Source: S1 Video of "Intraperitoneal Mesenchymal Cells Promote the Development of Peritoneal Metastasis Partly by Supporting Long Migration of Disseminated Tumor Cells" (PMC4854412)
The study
The authors grow the human gastric cancer line MKN45 with or without mesenchymal cells (PMC) from patients' peritoneal fluid, and test growth, apoptosis and motility of the cancer cells.

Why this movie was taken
It is the condition without PMC. MKN45 (1x10^4) were seeded alone in a 3.5 cm collagen-coated dish and filmed in a Biostudio system, one image every 5 min for 48 h. No fluorescent marker is mentioned; the paper describes MKN45 as small bright cells. Right panel: the field, with a printed frame counter (50 to 503 in this file) and coloured marks, P labels and tracks for about 16 randomly chosen cells, added by tracking software. Left panel: the software's graph of cumulative XY distance (mm) per tracked cell, in matching colours; its curves are already drawn in full at the start. Its axis in seconds appears to be playback time, not real time. No scale bar is visible.

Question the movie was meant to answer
How, and how far, do sparsely seeded MKN45 cells move when cultured alone?

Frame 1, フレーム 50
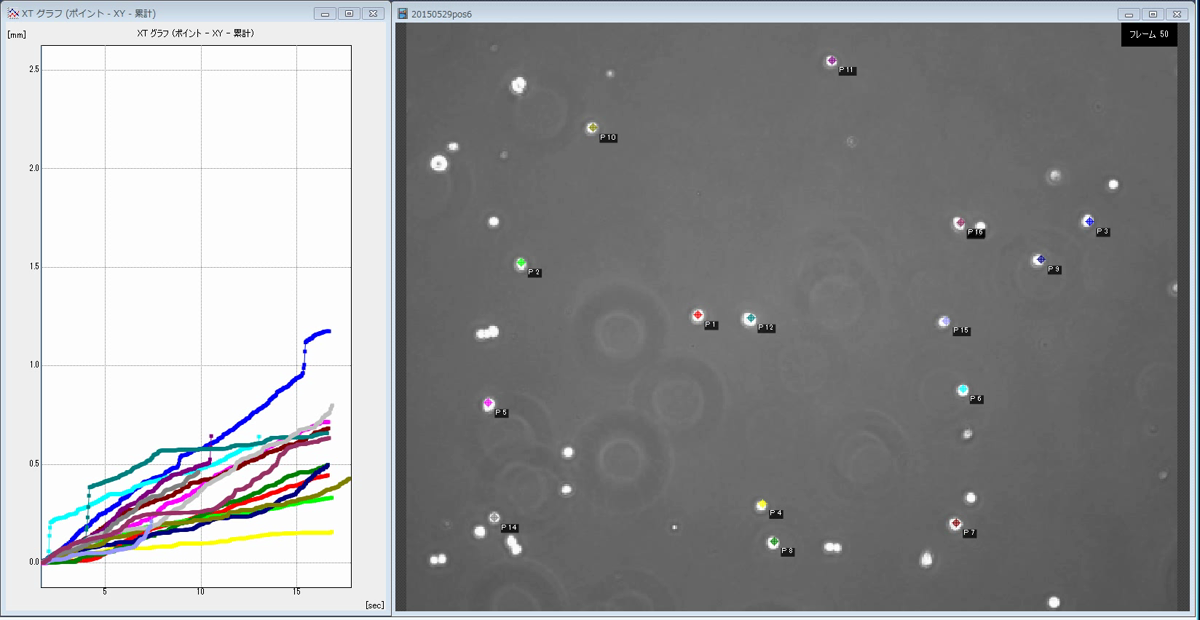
MKN45 is a moderately to poorly differentiated human gastric cancer line that, in other work, grows as a loosely adherent layer of spindle-shaped cells with poor cell-cell contact (PMC2362351). Here the cells sit sparsely on collagen, the main fibrous protein of the submesothelial matrix that tumour cells meet in the peritoneum. To crawl, a cell must grip collagen through integrins, push out an actin-driven protrusion and pull its rear forward with myosin; without traction it can only jiggle, roll or drift. With no PMC present, the cells lack any contact, matrix or secreted signals those partners might supply, so the film measures the cancer cells' baseline motility.

At frame 50, about 4 h in if counting began with filming, the cells are still compact and rounded. They refract strongly and look bright, and at this magnification none shows a lamella or a polarised front, so adhesion is probably weak. Most are single and well separated; a few touch as pairs or short clusters, which could be recent daughters or cells that settled together.

No movement can be judged yet from the field. The predrawn curves mostly end between about 0.15 and 0.8 mm, but they sum path length, so wobble adds to them; their abrupt steps suggest passive shifts or tracking jumps rather than crawling.

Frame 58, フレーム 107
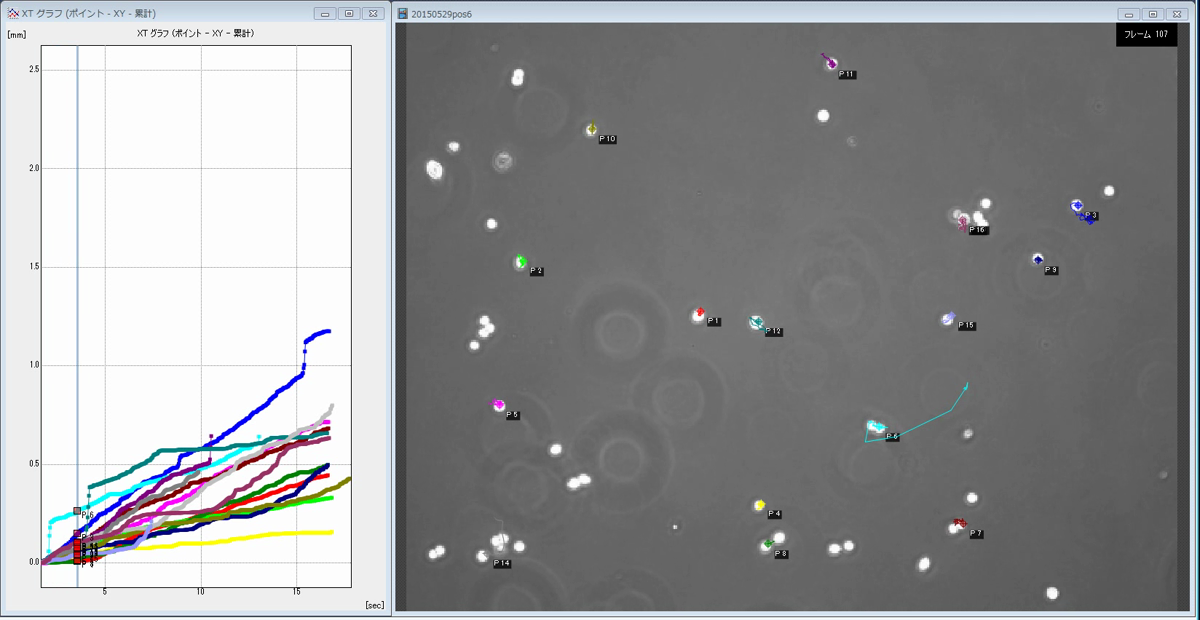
Over roughly 4.75 h, the MKN45 cells mostly wobble in place and proliferate rather than crawl. P1, P2, P4, P9 and P10 end within about a cell diameter of where they began, still round and with no visible lamella; P3 shifts a little farther. They probably grip collagen too weakly to turn actin and myosin activity into sustained traction.

P6 is the exception, and division probably starts it. P6 turns into a touching pair at its site around frame 58; some 20 min later both halves let go together, cover about 0.15 mm in a few images and settle as a doublet. Cells dismantle their integrin adhesions to round up for mitosis in other work (PMC6122981), so a dividing cell with little grip could be freed and then carried passively. A blurred, out-of-focus cell crosses the field on nearly the same heading, which points to loose cells being carried, and another arrives near P11.

Division needs no migration: a single cell between P5 and P4 becomes a pair whose daughters separate slightly and touch again, and P8 gains a close neighbour, probably a daughter, without leaving its place. The group around P16 also enlarges, though arriving cells could contribute.

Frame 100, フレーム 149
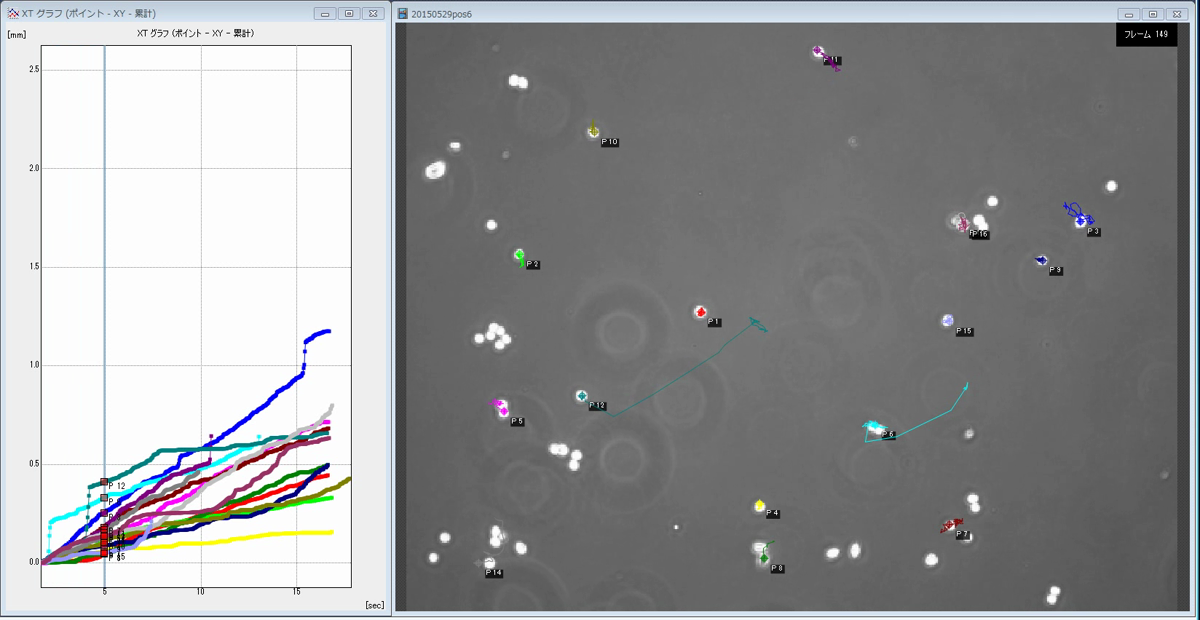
Over these 3.5 h the MKN45 cells keep dividing, and their only large displacement again follows a doubling. P12 stays near its starting point as a single cell, widens into a doublet around frame 119 with no cell seen arriving, and leaves as that doublet within about 10 min. It covers roughly 0.25 mm in a few images and stops near P5. Weakened grip at division probably freed it, as with P6, and its path runs in nearly the same direction as P6's jump, which favours passive carriage over crawling. Other round cells cross the field on the same heading, near P5 or along P12's path, and are soon gone, confirming a loosely attached population.

P8's two probable daughters behave differently: they elongate, then widen and lose some of their brightness, so a few cells do spread on collagen.

P5 becomes a touching pair, the single cell beside the pair below it becomes two, and single cells near P7 and at the field's lower edge also become pairs, probably by division. The group between P2 and P5 grows too, by division or arrivals. P3 wanders in a small loop, while P1, P4 and P9 barely shift, consistent with poor traction there.

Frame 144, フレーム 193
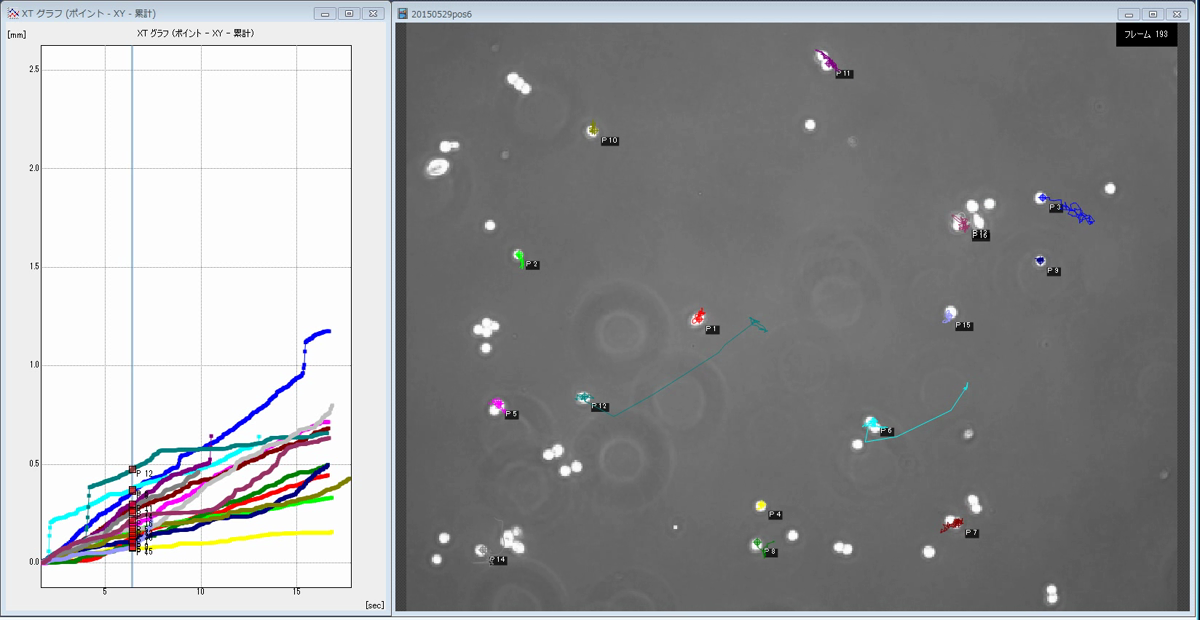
P3 now gives the best hint of active motility: after looping locally, it moves about 60 µm, several cell diameters, past P9, which stays in place. The shift is gradual, unlike the jumps of P6 and P12, and a still neighbour argues against flow carrying every cell. P3 remains round with no visible lamella, however, so weak blebbing motility, rolling or local drift could all explain it.

Most other MKN45 cells still jiggle. P1 swings out about a cell width and partly returns, while P2, P4 and P10 hardly change position.

Cell-cell contacts are loose too. P8 and its close neighbour part by about 50 µm, and the four cells below P5 separate, then regroup as pairs, so poor cohesion accompanies weak grip on collagen. P11 becomes a doublet and the pair at the upper left becomes three cells, probably by division, though arrival is possible: several round cells pass through between P2 and P1 and are soon gone.

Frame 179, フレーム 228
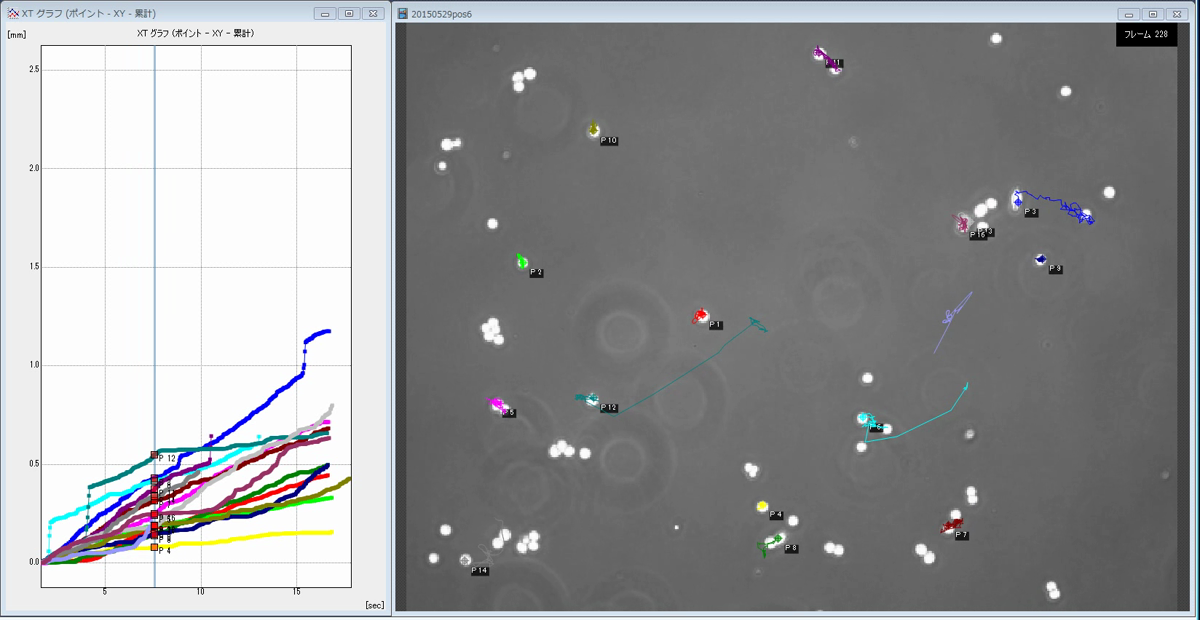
Weak grip on collagen now costs the population a tracked cell. P15, which had kept to roughly one place, lets go around frame 224 near the end of this 3 h interval and is already two-lobed as it moves. The doublet passes above P6 and reaches the space above P4 about 25 min later, some 0.35 mm away on the heading P6 and P12 took. The round cell that then lies near P6 is another one, which came past P9.

A very large cell beyond P2 and P10, probably polyploid, shows the same link more plainly. It contracts into a sphere near frame 200, splits into three cells by frame 209, a pattern that fits multipolar mitosis, and all are gone within 5 min. An arriving doublet takes the place. Division thus seems to be when attachment fails.

P3, by contrast, gains shape: after advancing a little farther while round, it stretches into a spindle about 25 to 30 µm long, evidence that it grips and spreads on collagen.

Proliferation continues: P8 becomes a doublet and the single cell beside P7 a pair, both probably by division. P1, P4 and P10 stay put. The four cells below P5 line up, then regroup as three plus one, while P6's doublet parts, so contacts remain reversible.

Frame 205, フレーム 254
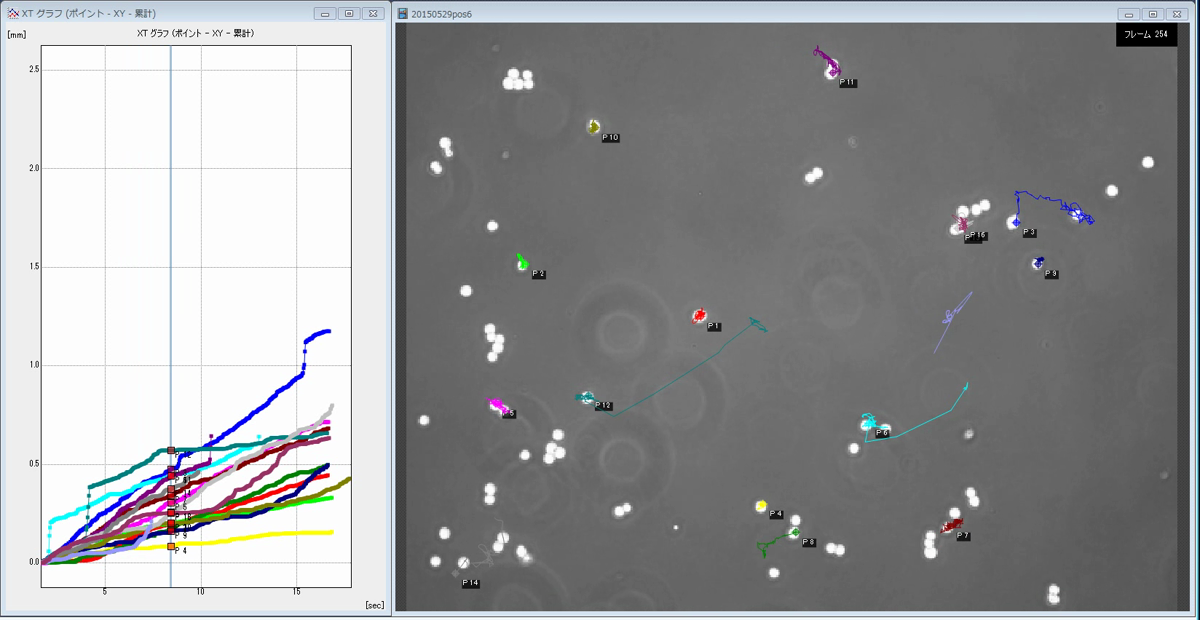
P3 now gives the clearest sign of active motility so far. It stays stretched as a spindle for most of these 2.2 h and works its way along its own long axis by about 40 µm, then rounds up within about 10 min at the leading end. Elongation and gradual advance on a line that differs from the path of drifting cells fit traction on collagen, although no lamella can be resolved; the sudden rounding could be retraction or entry into mitosis.

Most other MKN45 cells still move by losing and regaining contact. The doublet above P4, probably P15's, drifts roughly 0.2 mm in about 20 minutes, then stays put well below P5. Its heading matches the earlier jumps of P6 and P12, so weak grip plus a common carrying force, probably flow of the medium, explains all three. Other round cells and pairs pass through the same way.

Cohesion remains poor. P8's doublet first stretches out and then parts, with P8 beside a neighbour and its probable sister about 60 µm away, while a cell rests against P12 for about an hour and leaves. The upper-left group and the one below P5 gain cells by division or arrival. P1, P2, P4 and P10 barely move.

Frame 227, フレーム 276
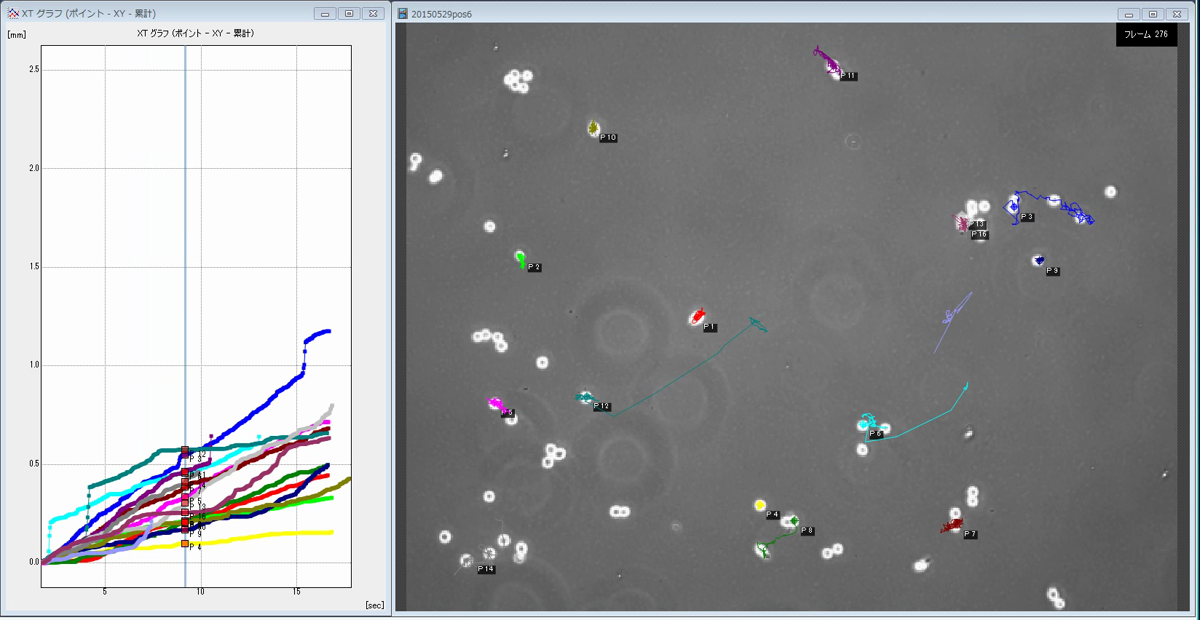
P3 divides in this 1.8 h interval: the cell that rounded up stays spherical until about frame 262, then becomes a pair, so its rounding was probably mitotic. The pair steps back about a cell diameter and elongates again without being swept off. A cell able to spread apparently keeps enough hold to divide in place, unlike P6, P12 and P15.

Loosely held MKN45 cells are meanwhile carried past attached ones, and their shared heading strengthens the case for directed medium flow. The doublet below P11 is already in transit as the interval opens; a doublet, probably the same one, next lies between P2 and P1, more than 0.3 mm on in under half an hour, and is gone soon after. Single round cells follow similar paths, and one passes beside the four-cell chain above P5.

That chain bends and straightens but holds together, so contacts can slip without breaking. P5's companion, by contrast, edges away, and the cells around P14 spread apart.

P4, P9, P10 and P12 barely move. P1 looks elongated at the end, perhaps starting to divide. The dark centres appearing in all cells at once reflect a focus shift, not a change in the cells.

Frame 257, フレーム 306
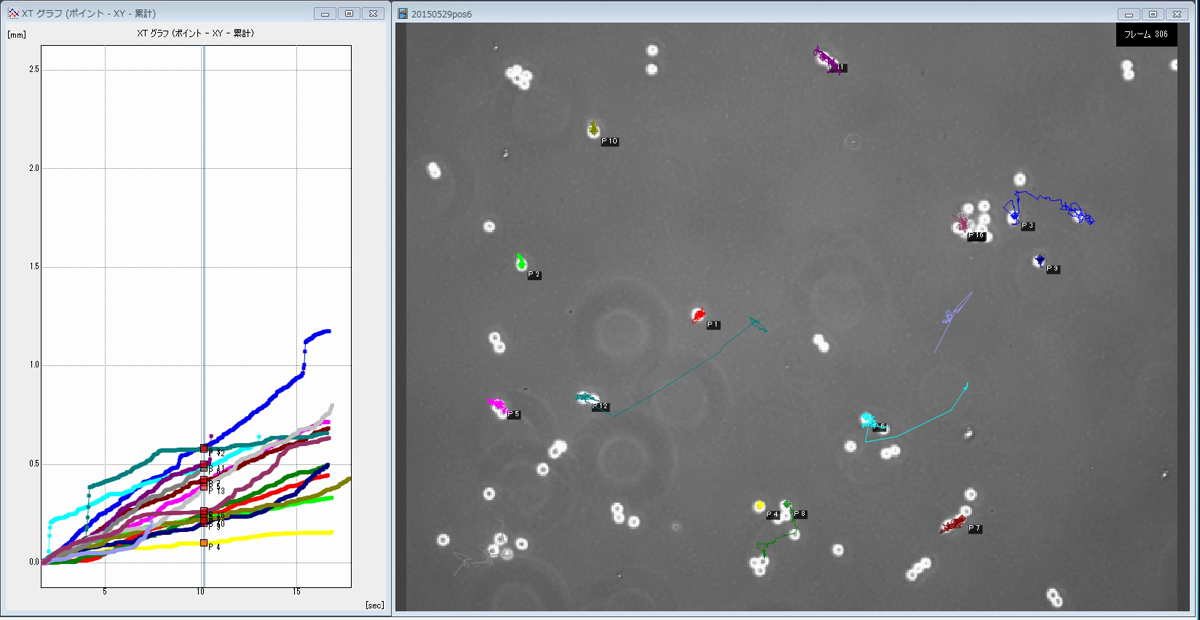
Over these 2.5 h the MKN45 cells keep proliferating locally, but their weak adhesion keeps dispersing the groups they build. The elongated cell below P7 becomes two, then a row of three, and the cell at P8's old position gains neighbours, probably by division, though loose cells could also have joined. P12 looks doubled at the end. P1, which I suggested might be dividing, is round and still single, so its elongation was transient. P3's two daughters draw apart by a few cell widths; P3 is the one nearer P9.

The chain above P5 breaks up, leaving only a pair. P14 is lost from its site around frame 297, within one 5 min image; an elongated body about 50 µm away in that image may be P14. The pair to the right of P8 loses one member. Round singles and doublets pass through, and a doublet ends beside P6, which stays put.

P8 creeps about 20 µm toward P4's side in small steps, against the drift of loose cells, so slow active motility is possible there. P3 shifts only about a cell diameter, and P4, P9 and P10 barely move, so sustained traction remains rare.

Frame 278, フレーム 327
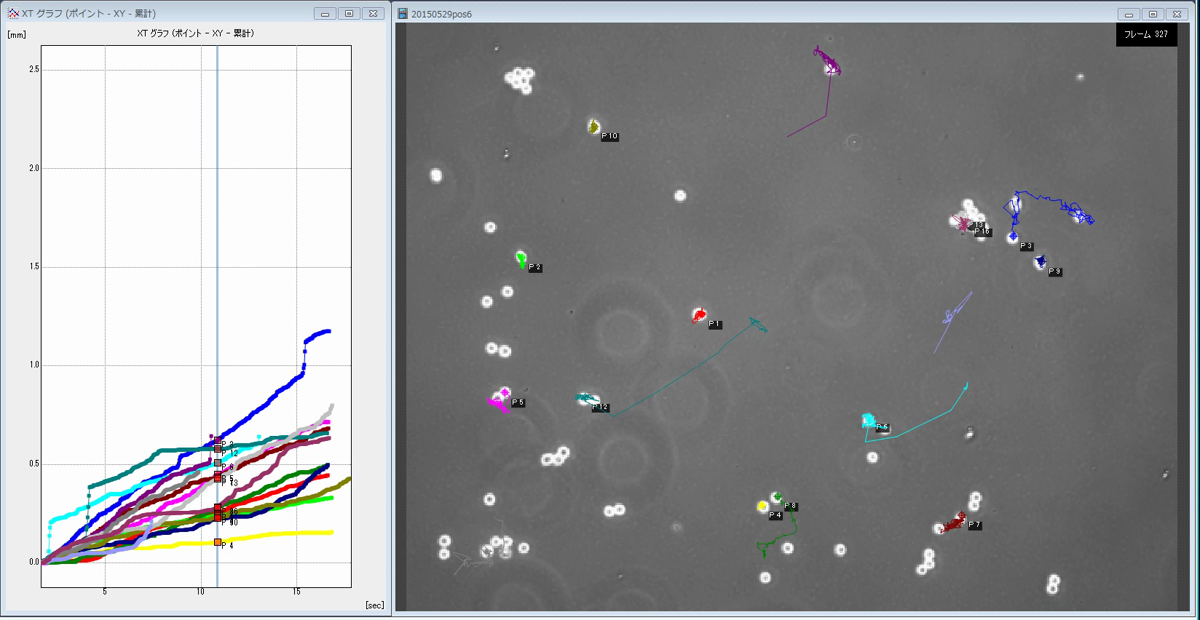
Division again comes just before a tracked cell is lost. P11 has a close neighbour; its half of the pair swells and doubles around frame 313, swings past the neighbour, and within about 15 min leaves as a doublet, its path growing by about 0.14 mm in a few images before tracking stops. The neighbour stays at the old site. Mitotic cells weaken their hold on matrix while strengthening adhesion to adjacent cells in other work (PMC10104879), which would explain why new sisters leave together. After its first step, P11's doublet takes the heading of the P6 and P12 jumps, again favouring medium flow.

Cells carried past rarely stick: a small group touches P1 and is soon gone, and three cells near P5 leave again. P5 swings to the other side of its companion, perhaps nudged by them. P8 and P6 lose neighbours, so local growth is eroded by loss.

P8 keeps creeping the same way as before, by about a cell diameter. P3 shifts about 30 µm gradually while its probable sister moves the same way, so shared drift or coordinated creeping both remain possible. P2, P4, P9, P10 and P12 barely move.

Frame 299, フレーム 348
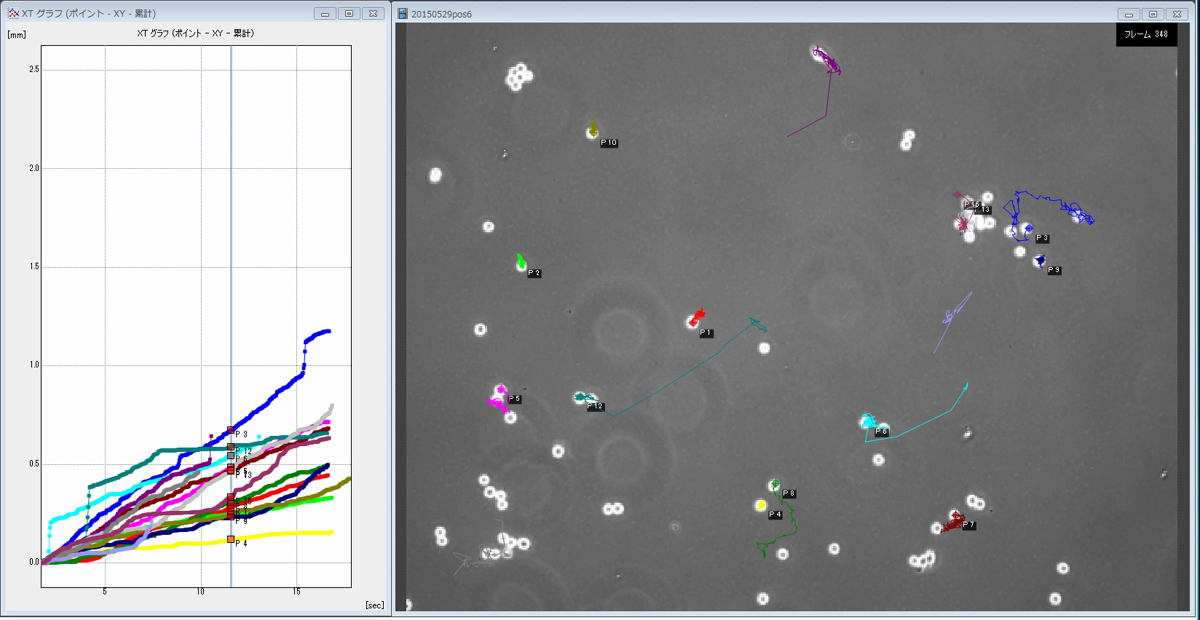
The MKN45 population keeps exchanging loosely held cells over these 1.75 h, and most of its rearrangement still needs no crawling. Round singles and small groups pass through toward the P5 side of the field. A doublet touches P1, and a doublet, probably the same one, lies roughly 0.12 mm away near P12 about 15 minutes later, then is gone. P1 and P12 stay put, so flow removes the weakly held cells and spares those with enough grip.

The trio below P5 folds from a row into a compact cluster, showing again that contacts slip without breaking. It then drops to one cell within about 20 minutes, while a nearby single becomes a four-cell chain; lost trio members may have joined it. P5 gains a third cell, by division or arrival.

The group around P16 grows and loosens, and P16 shifts within it. P3 moves only about a cell diameter and now sits among close neighbours, again with no visible lamella. P2, P4, P9 and P10 barely move.

